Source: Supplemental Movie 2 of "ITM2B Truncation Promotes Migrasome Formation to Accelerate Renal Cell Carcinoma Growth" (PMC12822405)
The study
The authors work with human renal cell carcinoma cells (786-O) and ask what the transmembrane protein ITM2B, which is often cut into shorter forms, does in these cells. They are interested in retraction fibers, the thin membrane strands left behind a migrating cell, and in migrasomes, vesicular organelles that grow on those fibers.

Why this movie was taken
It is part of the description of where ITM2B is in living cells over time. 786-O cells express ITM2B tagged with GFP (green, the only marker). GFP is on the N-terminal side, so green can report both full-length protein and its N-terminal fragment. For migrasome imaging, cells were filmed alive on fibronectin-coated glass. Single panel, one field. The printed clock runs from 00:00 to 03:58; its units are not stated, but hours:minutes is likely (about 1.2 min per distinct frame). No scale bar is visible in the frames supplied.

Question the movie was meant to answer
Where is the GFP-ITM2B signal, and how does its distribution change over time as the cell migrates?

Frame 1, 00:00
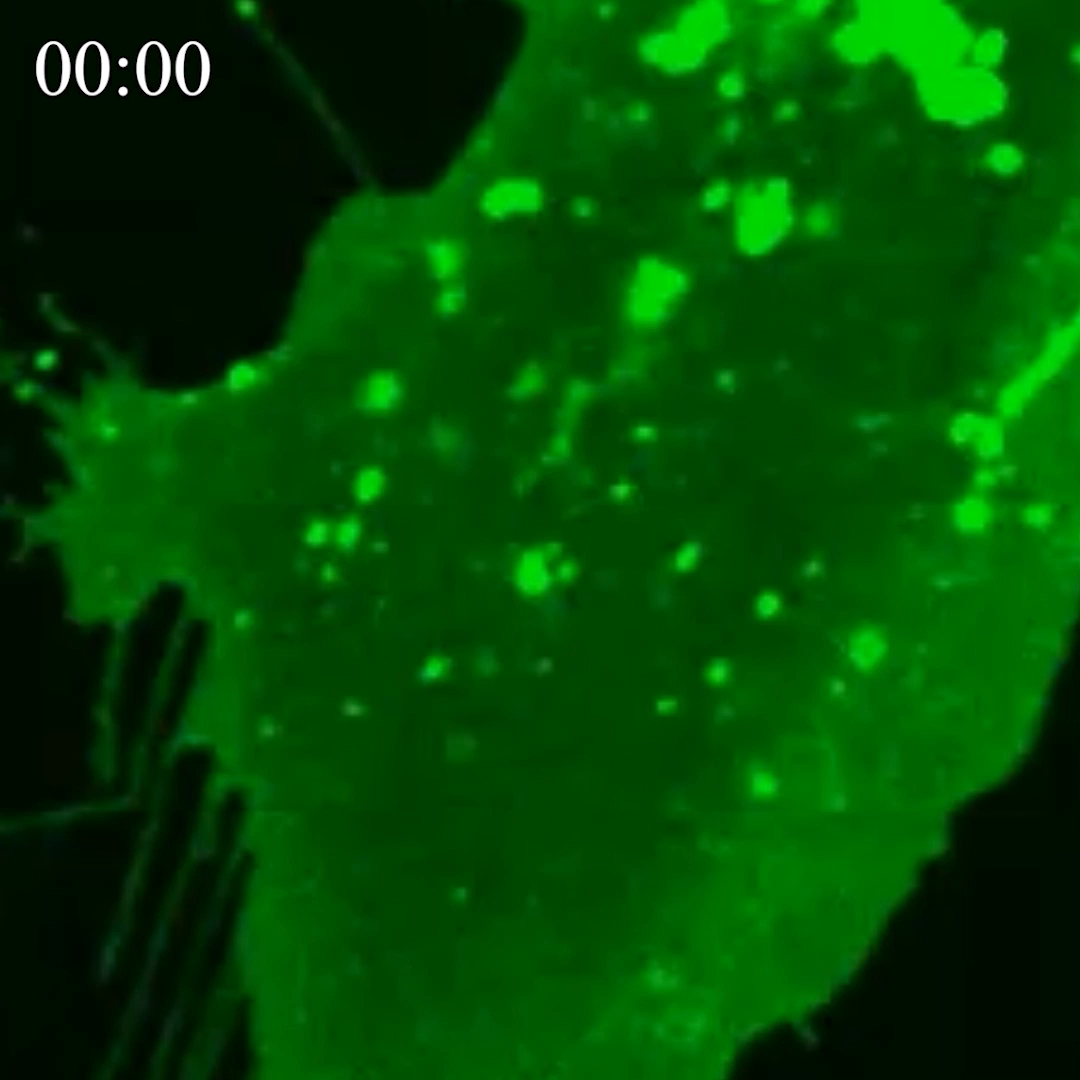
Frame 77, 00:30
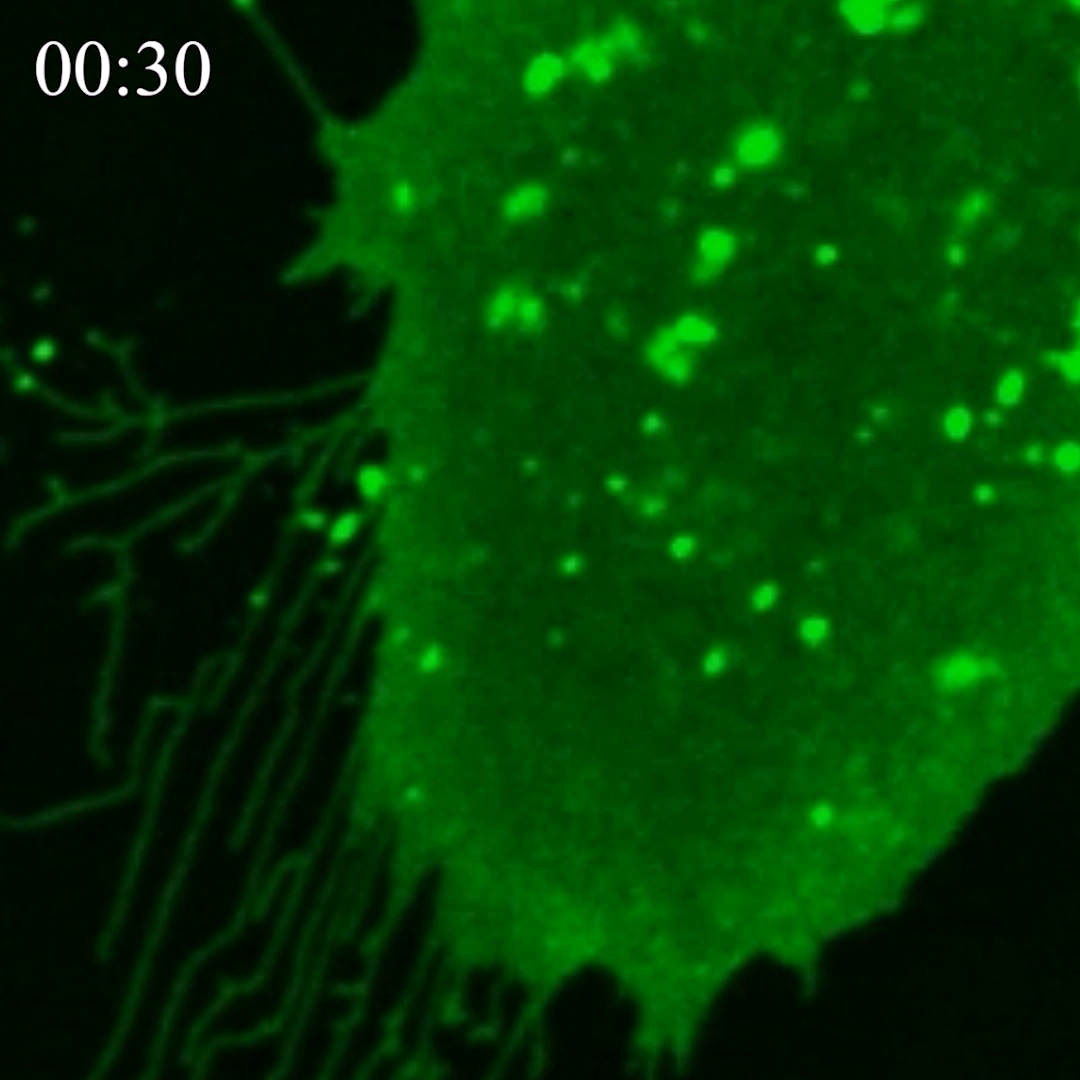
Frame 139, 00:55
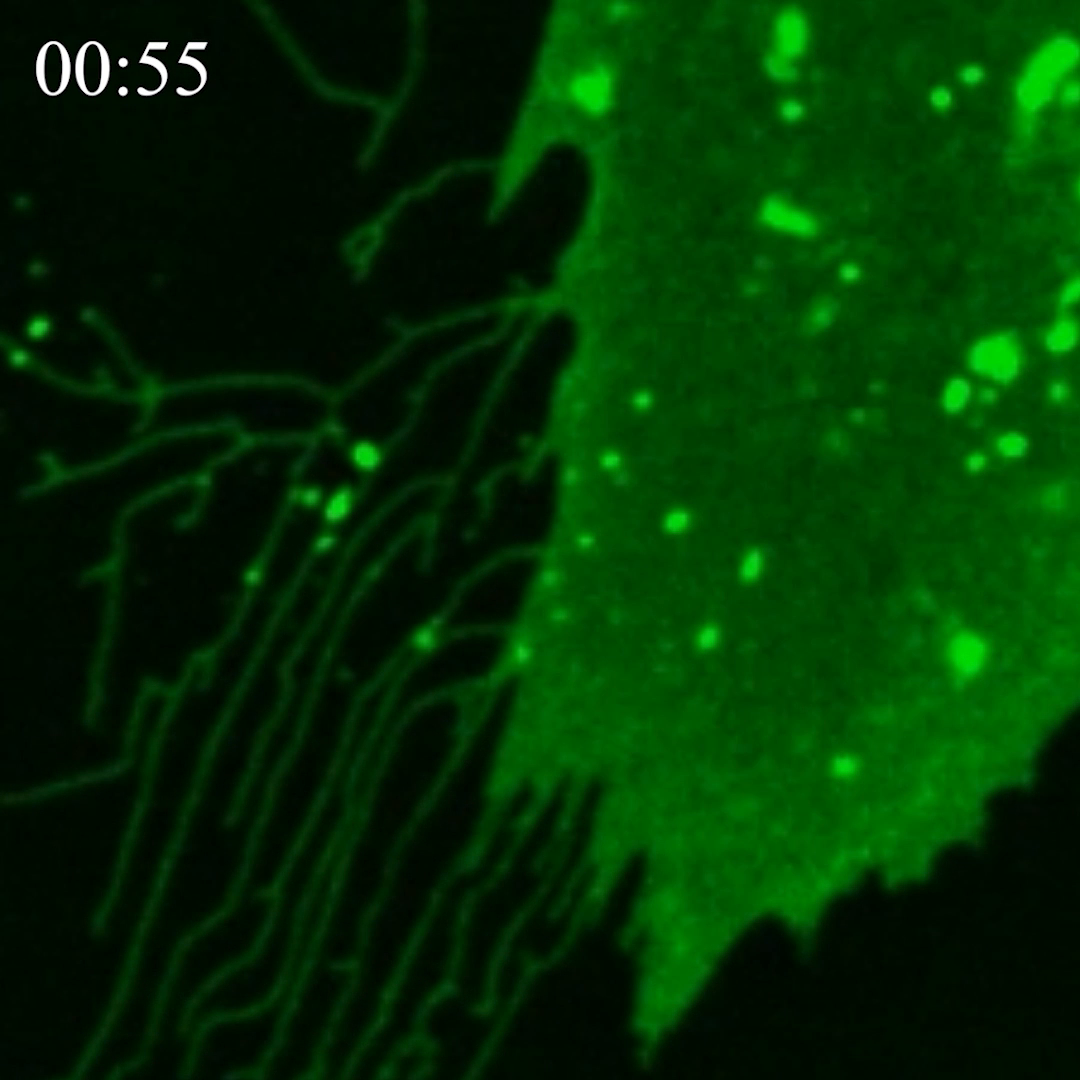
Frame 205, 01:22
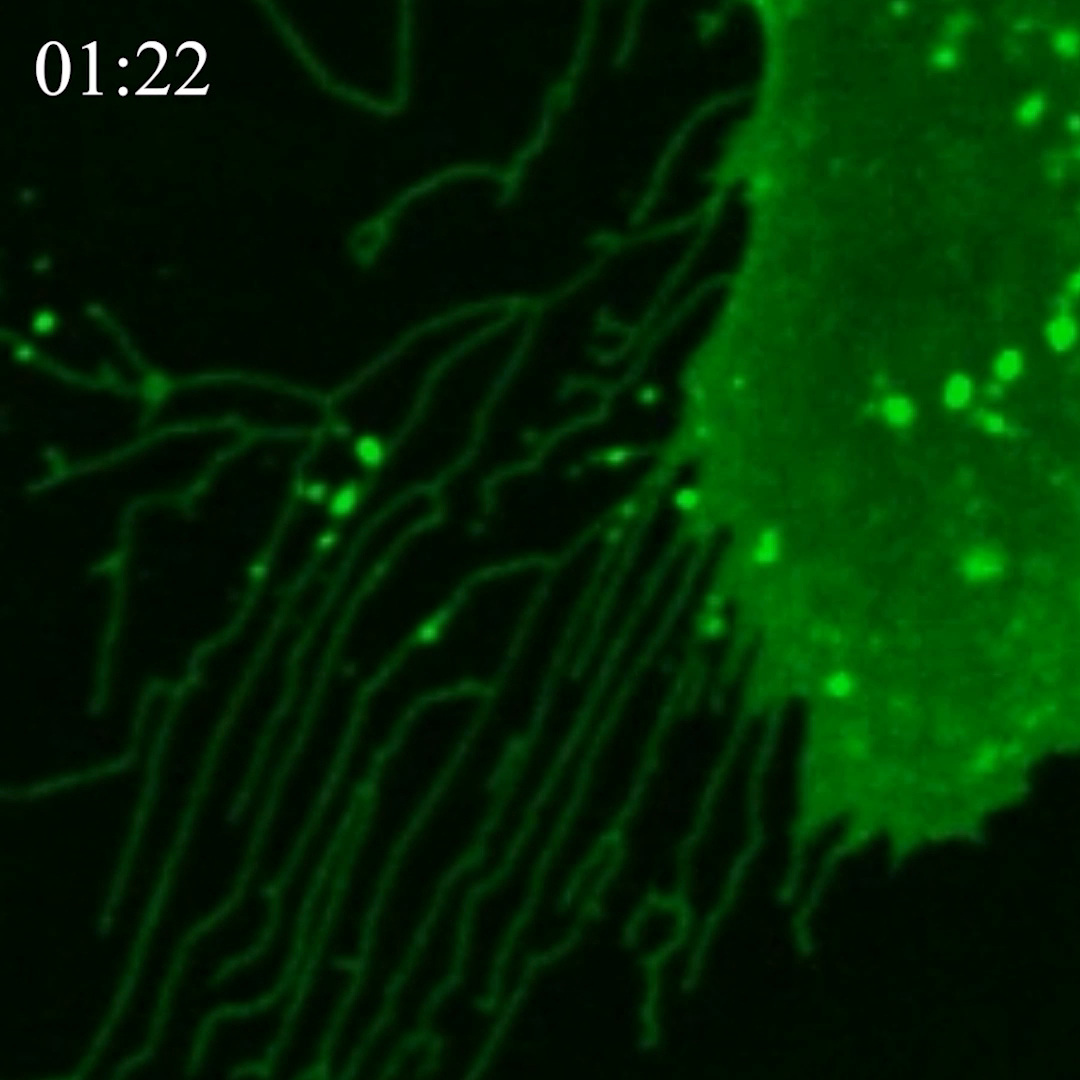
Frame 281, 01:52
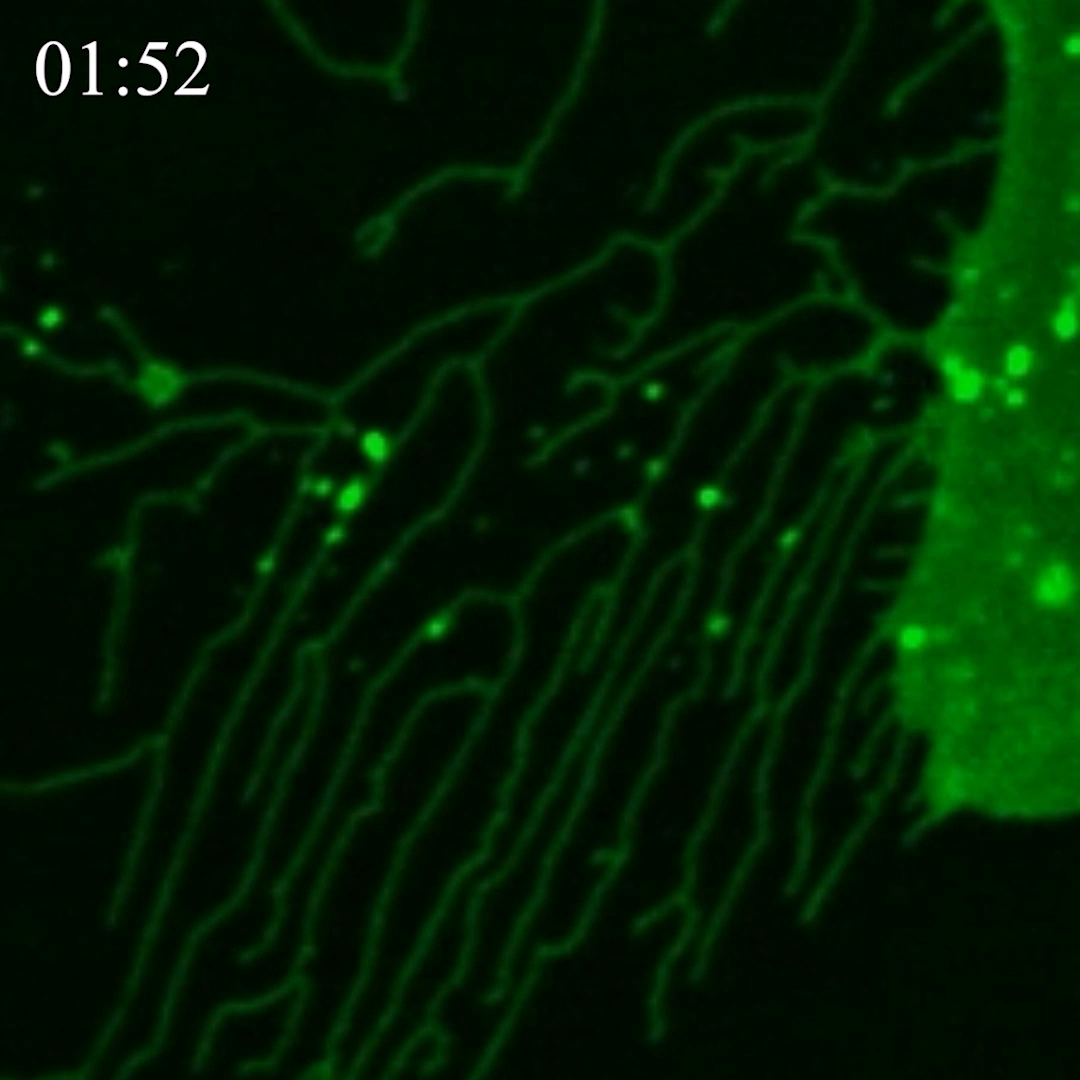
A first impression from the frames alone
Bright ITM2B structures stay locked to the substrate beneath the cell, are left behind, and persist without swelling. Seen in frames: a recognisable group inside the flank at 00:00 is exposed by 00:30 and keeps its arrangement to 03:58. Larger clusters near the margin do the same from about 02:02-02:43. They are brighter than the fibers from the start and do not inflate, unlike the two beads. Inference: they may be ventral adhesion-linked membrane, deposits the cell had crawled over, or organelles left behind. This would be a second route by which the cell leaves ITM2B behind, distinct from junction swelling.

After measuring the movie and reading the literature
Parked green vesicles are left behind, not swelling
In one kidney cancer cell, nine bright spots that sat nearly still under the cell were left among its trailing fibers and stayed about the same size for at least two hours, while a dim fiber junction nearby swelled.

What this movie cannot test comes first: it has one colour and no marker, so the identity of the bright puncta, the cause of their immobility and their fate after four hours are open.

What is seen is simpler. A migrating 786-O cell withdraws and leaves a carpet of retraction fibers. Among them are bright GFP-ITM2B puncta already visible inside the cell outline. After drift correction the two brightest keep nearly the same offset throughout, while other members shift by 6-27 px by exposure and then stay put. Locking concerns a subset: 10 of 44 puncta stayed within 10 px for 24 min, and 33 could not be followed that long.

All nine measured flank puncta lack bead-like swelling over about two bare hours: eight change by -8% to +9%, one by +17%. That one also gains signal, and another dims. The single measured bead doubles in diameter, 27.5 to 55.4 px, starting at a dim branch point. The arrangement is not perfectly kept: two middle puncta smear or touch as the margin passes and part as one bright and one dim.

The main observation belongs to the source paper. It states that immobile ITM2B vesicles on the basal membrane are left as cells move away, and Fig. 3E arrows puncta of this very cell for 125 min. TIRF, SMS2 co-imaging and double-tagged protein support basal vesicles carrying the N-terminal fragment. By eye, stranding is clear in Movie 4 and faint in Movie 5. Of the first reader's options, organelles left behind fits best; adhesion-linked membrane and old deposits are untested and not excluded.

What remains is small. The paper says enriched sites swell into migrasomes, whereas these nine do not within the movie. It already reports unswollen puncta when TSPAN4 is depleted or ITM2B is mutated at C54. Several results oppose a clean split of fates: Movie 6 swells after six hours, Fig. S4A shows a spot reaching a junction before swelling, a bright tip is drawn into a bead in Movie 3, and a swelling Movie 9 site is slightly enriched at the start. Vesicles in fibers are also known from other cells. A second route of release is therefore not shown.

A deciding experiment would follow every stranded punctum with TSPAN4, SMS2 and a lysosomal marker for over ten hours, and compare its fate with dim junctions.

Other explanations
Probabilities overlap and do not sum to one.
1. Immature migrasomes that would swell later (0.2). For: Movie 6 swells only after more than 6 h; Fig. S4A shows a spot moving to a junction before swelling; in Movie 3 a bright tip is drawn into the growing bead; punctum f grows slightly. Against: 8 of 9 within -8% to +9% over 2 h.
2. Ventral adhesion- or clathrin-linked membrane (0.1). For: fixed to the substrate. Against: the paper reports hollow vesicles. Untested here.
3. Old deposits the cell had crawled over (0.05). For: the cell already covers the site in frame 1. Against: two middle puncta change as the margin passes; Movie 4 releases puncta from the cell rear. Not excluded.
4. Stranded late endosomes/lysosomes or overexpression aggregates (0.15, the first can be the same thing as the best explanation). Endogenous truncated ITM2B is in the migrasome fraction, which does not test puncta; Fig. S3E shows TSG101 only, not a lysosomal marker.
5. Imaging artefact: rejected for position and size; not for brightness of the clipped puncta.

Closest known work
Nearest, opened: PMC12822405 (source). Same: immobile basal ITM2B vesicles left among fibers, this very cell. Differs: it links enriched sites to swelling and gives no fate count that I found.
Next, opened in selected passages: PMC11291916. Same: single or clustered vesicles inside retraction fibers, carriers reaching migrasomes. Differs: active transport, other cargo, not parked vesicles.
Left as new: only the size record of nine puncta in one cell, without bead-like growth.
Listings only, not opened: PMC11900186, migrasomes start preferentially at tubular junctions; PMC9950420, two-stage swelling and TSPAN4; PMC10431708, integrin-anchored fibroblast tracks. The SMS2-foci study was not found by my search.

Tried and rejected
Drift as the cause of immobility: rejected. Chance linking: offset seeds gave 0 full tracks. The track labelled BEAD in a check was a bright punctum at the left edge, so it was discarded as a control and the true node bead measured. Tracks of constant 6.8-12 px width in a check are the printed clock. Automatic exposure times in a check were too noisy. Brightness of the two clipped puncta and the late bead's early track were dropped. The bead's integrated signal was not used, because the fixed radius cuts off a large bead. Claim of 3.3 h for all puncta withdrawn: about 2 h is what all nine support.

